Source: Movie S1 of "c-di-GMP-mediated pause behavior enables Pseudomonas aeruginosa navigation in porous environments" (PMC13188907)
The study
The authors track single P. aeruginosa cells, which have one polar flagellum, in soft agar (a porous gel) and in liquid, and ask how confinement affects swimming and what regulates it.

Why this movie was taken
3D tracking shows only cell position, so the flagellum was imaged directly. The strain is fliC T394C, whose flagellin carries a cysteine that binds a thiol-reactive dye (Alexa Fluor 568 maleimide). White signal on black is this dye; the paper says the filament tip appears brightest. No separate cell-body marker is described. The episode was chosen while the cell was moving at low speed in the gel. Single panel, 100× oil objective, 50 fps, played at 10 fps. The printed clock runs from 0.02 to 14.98 s; about half of the file's frames appear to be repeats. No scale bar is visible in the frames supplied; the agar concentration for this movie is not stated.

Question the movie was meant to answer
What does the flagellar filament do while the cell is in a low-speed episode in the gel?

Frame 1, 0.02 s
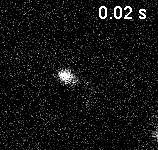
A single P. aeruginosa cell sits in soft agar, a mesh of polysaccharide with fluid-filled pores, and swims with one helical flagellin (FliC) filament at a pole. A rotary motor in the envelope, driven by ion flow through its stators, turns the filament through a flexible hook while the body counter-rotates. From work in liquid, one rotation direction pushes the cell and the other pulls it, so motor switching, biased by chemotaxis signalling through CheY-P, produces runs and reversals, with pauses between some (PMC4817248). In a gel, a slow cell could have a stopped motor, a filament still turning while the body is jammed, frequent reversals, or a filament wrapped around its body, a slower swimming mode reported in several polar flagellates, P. aeruginosa among them (PMC9765564, PMC13627651). Position tracking cannot separate these; dye on the filament might.

At the start, the labelled flagellin is concentrated in one compact, slightly elongated patch, fading along one side, with only a doubtful haze beyond it. Given the reported bright tip, this patch is probably the distal filament, but a filament seen end-on or coiled close to the body could look similar. No helical wave is resolved and the body is unlabelled, so neither pole position, rotation nor wrapping can be judged yet. A second labelled object lies at the edge of the field.

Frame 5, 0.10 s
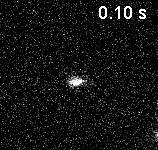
The labelled flagellin is not held rigidly by the gel. The patch barely shifts up to 0.06 s, then moves by a little over half its own length by 0.10 s, toward the side where its signal faded earlier and where a thin, faint extension, possibly shaft, shows at 0.06 s. It also becomes more compact and its long axis swings. The labelled object at the field edge stays put, so stage drift does not explain this.

If the patch is the distal filament, its free end has probably swept through a pore, driven by a turning motor, by body counter-rotation, or by both. A short lurch of the whole cell fits too, as does passive bending of a slack filament, and the unlabelled body cannot decide between them. In liquid, such motors turn a filament at tens of revolutions per second or more, so these images, 40 ms apart, would catch scattered phases of rotation rather than follow a turn. A single step therefore gives neither rotation rate nor direction, and does not yet rule out a paused motor.

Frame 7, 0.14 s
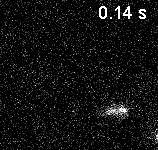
The flagellin makes a much larger jump, so the filament is probably being driven while the cell itself goes nowhere fast. In 40 ms the labelled patch moves two to three times its own length, while the labelled object at the field edge stays put. Without a scale bar this is rough, but even if the patch is close to the optical resolution limit, the jump implies tens of micrometres per second. That is free-swimming speed, unlikely for a whole cell in a low-speed episode. A filament tip swinging around a held body fits better, and passive bending or a paused motor now looks less likely. A sudden pivot of the body, carrying its filament with it, remains possible.

The signal is also longer and dimmer, brightest at one end and fading along the other. This could be the tip with more of the shaft in view, or a tip smeared by motion or slightly out of focus. Wrapping still cannot be judged.

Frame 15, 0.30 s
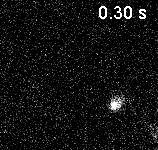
The filament keeps changing its pose, but its labelled part now stays near one place, as if the cell has settled into a new position after the big jump. From 0.14 to 0.30 s, the patch wanders by less than about its 0.14 s length. It shortens from a two-lobed streak to a compact spot, and by 0.30 s its bright end lies on the opposite side, with a faint tail trailing the other way. These steps are larger than the noise, so the filament is probably still turning or being re-angled, rather than locked. Foreshortening as it tilts toward the viewing axis could compact it; the two lobes might be helical crests, though no wave is resolved.

My earlier preference for a tip sweeping around a held body now looks too strong: repeated wide sweeps should scatter the patch, whereas jump-then-stay also fits a pivot or brief hop by the cell. Compactness alone does not show wrapping.

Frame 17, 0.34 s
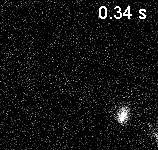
The labelled part of the filament moves again, so my earlier "settled" was too strong: the stay near one place lasted only about 0.16 s. Between 0.30 and 0.34 s the flagellin patch shifts by somewhat less than its own length, while the labelled object at the field edge stays nearly put. The step is much smaller than the 0.14 s jump, so it no longer demands free-swimming speed. A short body movement through a pore could produce it, as could a filament tip swinging while the body is held.

The patch moves mostly sideways to the axis suggested by its faint tail at 0.30 s. That suits a sweep or pivot slightly better than thrust along the filament, though so short a patch defines its axis poorly. It is now longer and more diffuse, probably from tilt, motion during exposure or defocus. Continued re-angling argues against a filament jammed by agar, but rotation and wrapping remain unresolved.

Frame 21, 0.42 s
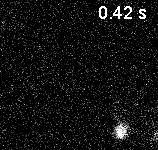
The flagellin patch now keeps moving away instead of jittering in place, so either the cell, or its pole, is advancing through a pore, or the filament's tip is following a curved sweep. Between 0.34 and 0.42 s it covers about its own length in two steps. The second step is longer than the first, and the path bends by roughly 40 degrees, while the labelled object at the field edge stays put. Even if the patch is near the resolution limit, that is at least a few micrometres per second, plausible for a brief advance by the body, though a bending, accelerating path suits a tip on an arc rather better.

The filament is also re-angled on the way: its long axis swings by tens of degrees by 0.38 s, then the patch becomes rounder and more diffuse, probably by tilting or leaving focus. Turning during travel fits an active motor, but body rolling could do it too. This path starts roughly along the patch's 0.34 s axis, so the movement is not purely sideways. Faint haze behind it is too weak to identify as shaft, so push, pull and wrapping stay unresolved.

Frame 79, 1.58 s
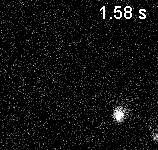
The cell's filament enters its longest hold so far, then breaks from it. After a small further advance, by about a third of its length, the flagellin patch stays in the same place from 0.46 to 1.42 s, almost a second, without a single excursion between images 40 ms apart, and its pose changes no more than the noise. My argument from re-angling against a jammed filament was therefore too general: the gel may hold the tip for most of a second. A paused motor, or a filament spinning about a nearly fixed axis, would look similar.

Through the whole hold a faint, thin tail runs from the patch for about three of its lengths. It is probably shaft, with the body toward its far end. The tip then leaves in growing steps, from about a third of a length by 1.46 s to a whole length in the last step, and by 1.58 s has moved one to two lengths back along this tail, while the edge object barely moves. Either the cell has pulled its tip free by moving body-first, perhaps after a motor switch, or the tip is being drawn back toward a held body, as in early wrapping. No coil is resolved.

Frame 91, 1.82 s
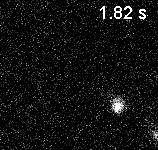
The cell probably creeps through its pore with the filament tip at the rear. After a pause or small back-step by 1.66 s, the flagellin patch advances in short, similar steps, covering over half its own length by 1.82 s while the edge object stays nearly put. If the patch is near the resolution limit, that is only a few micrometres per second, consistent with a low-speed episode.

The patch first broadens and swings its axis. From 1.70 s its brighter end consistently trails, and the signal fades toward the side it moves to. If the bright end is the tip, this polarity strengthens the body-first reading. It fits a filament pushing from behind, or a wrapped cell, which in other species moves with the flagellated pole leading and the tip trailing. A tip drawn slowly in toward a held body is also possible. No coil or wave is resolved, so the motor's state remains unknown.

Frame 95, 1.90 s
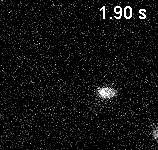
The filament breaks out of its slow creep and reorients, so the cell's pole is probably pivoting or its tip has slipped past an agar strand. The flagellin patch moves about a quarter of its length by 1.86 s, then roughly three-quarters of its length by 1.90 s, partly sideways to its earlier path, while the edge object stays nearly put. If the patch is near the resolution limit, the second step is several micrometres per second or more, still possible for a short body movement.

The patch's long axis also turns by more than half a right angle in that step, and its brighter end, which had trailed, now lies toward the leading side. My body-first reading from the trailing bright end is therefore weaker: brightness may follow the filament's tilt or rotation phase as much as its tip. A driven filament sweeping round, a body pivot, or the start of folding toward the body all fit; no coil, helix or body outline is resolved.

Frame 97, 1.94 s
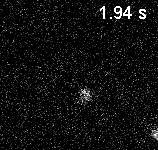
The filament accelerates out of its creep, so stored bending has probably been released from the gel, or the motor is sweeping the filament round. In 40 ms the flagellin patch travels slightly more than its 1.90 s length, continuing toward the side where its bright end lay, while the edge object shifts only slightly. The steps have grown from about a quarter to three-quarters to more than one length. If the patch is near the resolution limit, this is about ten micrometres per second or more, too fast for slow creep, though a brief hop by the cell could reach it.

The patch also dims, becomes diffuse and turns across its path, with a doubtful faint extension to one side. Motion blur should stretch it along the path, so tilting or swinging out of focus is more likely. That favours a three-dimensional tip sweep or pole pivot over straight advance. Wrapping would require such a swing, but no coil around a body is visible.

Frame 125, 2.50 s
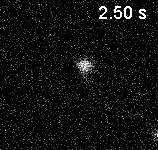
The filament's tip probably swings about a base that lies to one side of it, so a three-dimensional tip sweep remains a better account than straight advance. The patch becomes compact and is caught briefly twice: from 2.02 to 2.10 s, about one length on, and, after stepping back most of that distance, from 2.18 to 2.34 s. During the second hold a faint tail, possibly shaft, leads out sideways from the line joining the two sites, suggesting that the body lies on that side.

The tip then crosses the region fast. At 2.38 s it lies about one and a half lengths to the side the tail pointed to, at 2.42 s the flagellin is faint and spread into a possible arc, and by 2.50 s it is broad and bright about three lengths away, fading toward where it came from, while the edge object stays nearly put. A bent filament swinging over suits this sequence. Repeated motor switching that moves the whole cell to and fro is possible, but a sideways step out and back within about 0.1 s suits a long tip better than a body in a narrow channel. Wrapping or unwrapping is possible, though defocus could mimic the arc and no body is visible.

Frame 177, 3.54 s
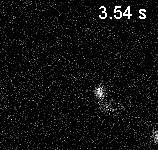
The filament's tip alternates between two sites while its base probably stays put beside them. At 2.58 s the flagellin is drawn out along its path, and from 2.62 to 2.78 s it is compact and still, about two lengths from the 2.50 s site. It fades and spreads at 2.82 s, then appears at 2.86 and 2.90 s as thin, curved streaks more than twice the compact patch's length, off to one side. By 2.94 s it is compact again within half a length of the 2.50 s site. It stays there to 3.26 s, then dims by about half and remains close by to 3.50 s. The two holds show faint tails that lead from different directions toward the same area. That, and the close return, are easier for a tip on a fixed base than for a cell reversing.

The curved streaks are the clearest view yet of the filament itself, bent and crossing between sites within about 0.1 s. At 3.54 s the tip has left again, and a fainter curved tail hooks away from it toward the same area, where the body probably lies. Buckling by an active motor, one helical crest, elastic release from a snag, or early wrapping all fit; no complete coil is visible.

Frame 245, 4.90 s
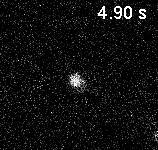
The filament probably folds back near its base, keeps moving there, and then swings out again. Within 40 ms, by 3.58 s, the flagellin has left its 3.54 s tip site for the suspected body side, near the far end of the curved tail. From 3.66 to 4.06 s it is broad and lobed, taking a different form in each image (a fork, a cup, a partial ring) while its centre stays within a fraction of its width. The changes are about twice those in a still patch of similar brightness, so the filament, or the body with it, is turning or flexing. Loops seen at changing angles, or a coil around the body, would look like this, making it the best candidate yet for wrapping. Defocus can make a ring but would not rearrange the lobes so fast.

From 4.10 s the signal is mostly compact, with a short faint tail, and lobed once more at 4.18 s. It stays near there until 4.50 s and spreads faintly at 4.54 s. At 4.58 s the tip lies several lengths away, within a length of its 2.50 and 3.02 s site. From 4.62 to 4.82 s it is held almost exactly where it was at 2.18–2.34 s, and by 4.90 s it is about a length on, with fainter signal trailing back toward the suspected body. Going back to both earlier sites strengthens the fixed-base reading: the tip probably swings outward, rather than leading a pulled cell.

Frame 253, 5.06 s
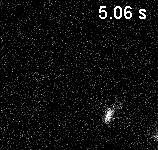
The filament's tip swings back toward the suspected body side, in keeping with a tip on a held base. The flagellin patch creeps about half its length by 4.98 s, then jumps nearly three lengths by 5.06 s, toward the side where its fainter signal lay, while the edge object stays nearly put. At 5.02 s, midway, it is a thin streak drawn out along the path. If the patch is near the resolution limit, the jump needs roughly twenty micrometres per second or more, within reach of a swimming cell but fast for one in a low-speed episode.

The bright part also turns by about 70 degrees between 4.90 and 5.06 s, ending long and largely crosswise to its path, with a faint tail leading off. A faint haze at 4.98 s, barely above the noise, lies near this tail; if both are shaft, the tip has swung about a nearby base. A driven tip sweep, elastic release or body pivot fits. This elongated pose shows no coil, so wrapping is unsupported here.

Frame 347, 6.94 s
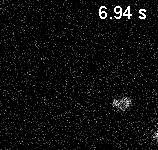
The filament gathers close to the suspected body and keeps moving there, making this the strongest case yet for wrapping. Until 5.34 s the flagellin patch alternates between lobed and compact near the suspected base, and from 5.38 to 5.54 s it is compact with a thin tail. At 5.66 s it steps more than a length to a site near the 3.66–4.06 s gathering, and by 5.70 s it shows two similar lobes side by side. From then to 6.94 s its centre stays within a small fraction of its width.

Within that fixed outline the lobes rearrange in nearly every image, among pairs, arcs and rough rings, by about twice as much as the noise in a still patch. Images 40 ms apart are little more alike than images 0.4 s apart, so the pose is renewed faster than this sampling, and no rotation rate can be read. Crests of a coil turning around a nearly stationary body would look like this. So would a bunched filament flexing beside the body, driven or, less likely, by thermal motion. Simple defocus explains neither paired lobes nor their rapid change, and a filament locked by agar with its motor stopped is now unlikely. My reservation at 5.06 s need not apply here, but without a labelled body wrapping is unproven.

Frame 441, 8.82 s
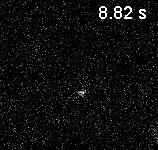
The filament probably ends its gathered state by stages and is thrown back out to a place its tip has used before. Until 7.66 s the flagellin goes on rearranging at the same site, about 2 s in all. From 7.70 to 7.94 s it settles into one slanted, two-lobed pose that varies no more than the noise, so whatever kept renewing its shape has slowed or stopped. At 7.98 s it turns, from 8.02 to 8.18 s it is compact and brighter about half a width away, and by 8.22 s it has moved farther off.

By 8.26 s, within 40 ms, the tip lies several lengths away, and from 8.30 s it is compact and still, within a third of its width of its 2.18–2.34 and 4.62–4.82 s site. A faint tail leads back toward the suspected body, as it did before. This step needs about fifty micrometres per second or more, and it ends at an old site, so a tip released from a held body is likelier than a whole-cell escape. Unwrapping after a motor switch or pause would fit, as would elastic release of a snagged filament. The patch dims by about a third at 8.58 s, too abruptly for bleaching, so it has probably tilted.

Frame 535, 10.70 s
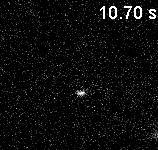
The filament's tip is held still at a site it has occupied twice before, so it has probably lodged in a pocket of the agar while the cell stays where it was. From 8.82 to 10.70 s the patch keeps within about a tenth of its width in every image, extending a stay that began at 8.30 s to about 2.4 s. Its pose varies no more than the noise, unlike the gathered state before it, where the lobes rearranged continually. The cell therefore shows two different ways of going nowhere: one with the filament bunched and active, one with its end extended and still.

A tip freely driven by a running motor should scatter more than this, so a snagged tip, a stalled or paused motor, or rotation about a nearly fixed axis fits. A newly trapped cell is less likely, given the return to an old site. No arc or paired lobes return, so wrapping gains no support here. By 10.70 s the patch is about a third brighter, perhaps tilting back into focus. This recovery makes bleaching an unlikely main cause of the dimming at 8.82 s.

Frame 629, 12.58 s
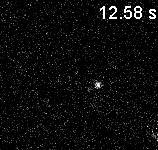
The tip breaks from its hold, swings farther out, and then comes back by stages rather than in one drift. At 10.78 s, 40 ms after it was last seen in place, the flagellin has moved more than two lengths and turned. By 11.02 s it is broader and brighter there. From 11.10 to 11.58 s it is held again, for about half a second. It then moves in short jumps, including a backward one at 11.90 s, and by 11.94 s lies to the side of its old site.

From 12.18 to 12.30 s the flagellin almost disappears, leaving doubtful haze nearer the suspected body. It reappears abruptly at 12.34 s as a compact bright spot, three to four lengths from the 11.02 s position, and stays there to 12.58 s with faint signal on one side. The sudden loss and return suggest a filament tilting in depth or leaving focus, rather than lost flagellin. Catching and slipping of a flexible tip, drawn back toward a held body, fits this sequence. A reversal followed by halting advance of the cell, perhaps through motor switching, is also possible. No ring or coil is resolved.

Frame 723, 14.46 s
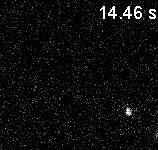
The filament's tip leaves its hold, visits an old site, turns out of the focal plane near the suspected body, and then comes out on the other side. It stays put until 12.86 s, spreads into a faint streak at 12.90 s, and from 12.94 to 13.14 s is bright and compact about three spot widths away, within half a patch length of the site it held around 3.02 s. It stretches at 13.18 s, dims and crosses several spot widths by 13.22 s, and nearly vanishes at 13.26 s. From 13.30 to 13.86 s it remains as a weak patch in one place, probably a filament pointing in depth. The edge object stays visible, which weakens the idea of a general focal shift.

After vanishing again at 13.94 s, the flagellin reappears at 13.98 s spread and lobed, close to where it gathered at 3.66–4.06 and 5.70–7.94 s, and is broad and bright by 14.10 s. It becomes an elongated patch with a short tail by 14.14 s, and by 14.46 s is compact, about six spot widths from where it was at 12.58 s. Repeated use of the same sites on both sides favours a long tip swinging on a held base over a cell hopping this far. The broad pose could be a brief bunch or partial wrap, but no coil is resolved.

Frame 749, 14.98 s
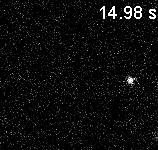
The hold reported at 14.46 s is brief: the filament's tip makes two more jumps, each through a moment of dimming. The flagellin patch stays put and compact to 14.62 s, nearly fades at 14.66 s, and is a weak slanted streak at 14.70 s, nearer the suspected body. By 14.74 s it lies about two spot widths from its hold, elongated, and stays there to 14.82 s. It spreads and dims at 14.86 s, again shifted slightly inward, and by 14.90 s has moved a similar distance onward, where it remains, compact, to 14.98 s.

The three stops lie at similar distances from the place to which earlier tails pointed, so a tip swinging in stages around a held base fits well, catching between moves. Two short body advances remain possible.

Over the movie, the filament alternates between still holds, bunched states that keep rearranging, and fast swings among a few sites it uses again. The gathered state at 5.70–7.94 s remains the best wrapping candidate, but without a body marker neither wrapping nor motor direction is established.

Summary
A *P. aeruginosa* cell swims by turning one polar helical filament. In a gel, agar strands obstruct the body and filament, so motor torque can go into bending or pivoting instead of progress. Here only dyed flagellin is visible, probably mostly the filament's distal part.

Over 15 s the flagellin alternated between holds and rapid moves within a limited region. It jumped several patch lengths by 0.42 s, stayed still from 0.46 to 1.42 s, crept back, then swung between sites until 3.54 s, twice as a thin curved streak (2.86–2.90 s). It bunched near one place at 3.66–4.06 s and again, for longer, at 5.70–7.94 s. It was then thrown out within 40 ms and held still from 8.30 to 10.74 s. After that it moved in short stages, with fadings, until 14.98 s. Faint tails in several holds lead from different directions toward one central area, so the cell body was probably held there while its filament swung around it.

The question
The movie answers partly. In this low-speed episode the filament is neither lost nor locked in one pose. It shows three states: an extended end held still for up to 2.4 s, a bunch that keeps rearranging near the body, and fast swings between sites, some lasting one 40 ms step. The tip returned to nearly the same site at 2.18, 4.62 and 8.30 s, and to another at 2.94 and 12.94 s. This favours swings on a held base over whole-cell hops, although small body movements cannot be excluded.

The bunched state (5.70–7.94 s; 6.94 s above) is the best candidate for wrapping around the body, a mode already reported in this species in other work (PMC9765564, PMC13627651). Its pose changed about twice as much as noise between images, so it was turning or flexing while the cell made no progress. The movie does not establish wrapping, rotation direction, or push versus pull: the body is unlabelled, no full helix is resolved, and the sampling is too slow to follow rotation.

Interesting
First, the bunched filament stopped rearranging at 7.70–7.94 s, just before it turned and was thrown out. A motor pause or switch could end a wrap in this way; my confidence is low to moderate, from one event. The longest holds and bunched state, about 1 to 2.4 s, are of the same order as the intervals between motor switches in tethered cells, about 1.2–1.4 s on average (PMC4817248). Two-colour imaging of body and filament at several hundred frames per second, with *cheY* mutants that rarely switch, would test this.

Second, the tip re-used a few sites. Pockets in the gel may catch it, or a few filament shapes may be mechanically preferred; re-use is clear, its cause is not. Imaging the gel strands, and varying agar concentration, would separate these.

Third, if the bunched state is wrapping, it may help escape, as proposed for screw-like motion in *Shewanella* and *Burkholderia* (PMC13627651). Here no net escape followed, so my confidence is low. Losing MotAB stators strongly impairs wrapping in *P. putida* at low viscosity (PMC9765564), so *motAB* and *motCD* mutants with a membrane dye would test whether torque is needed.

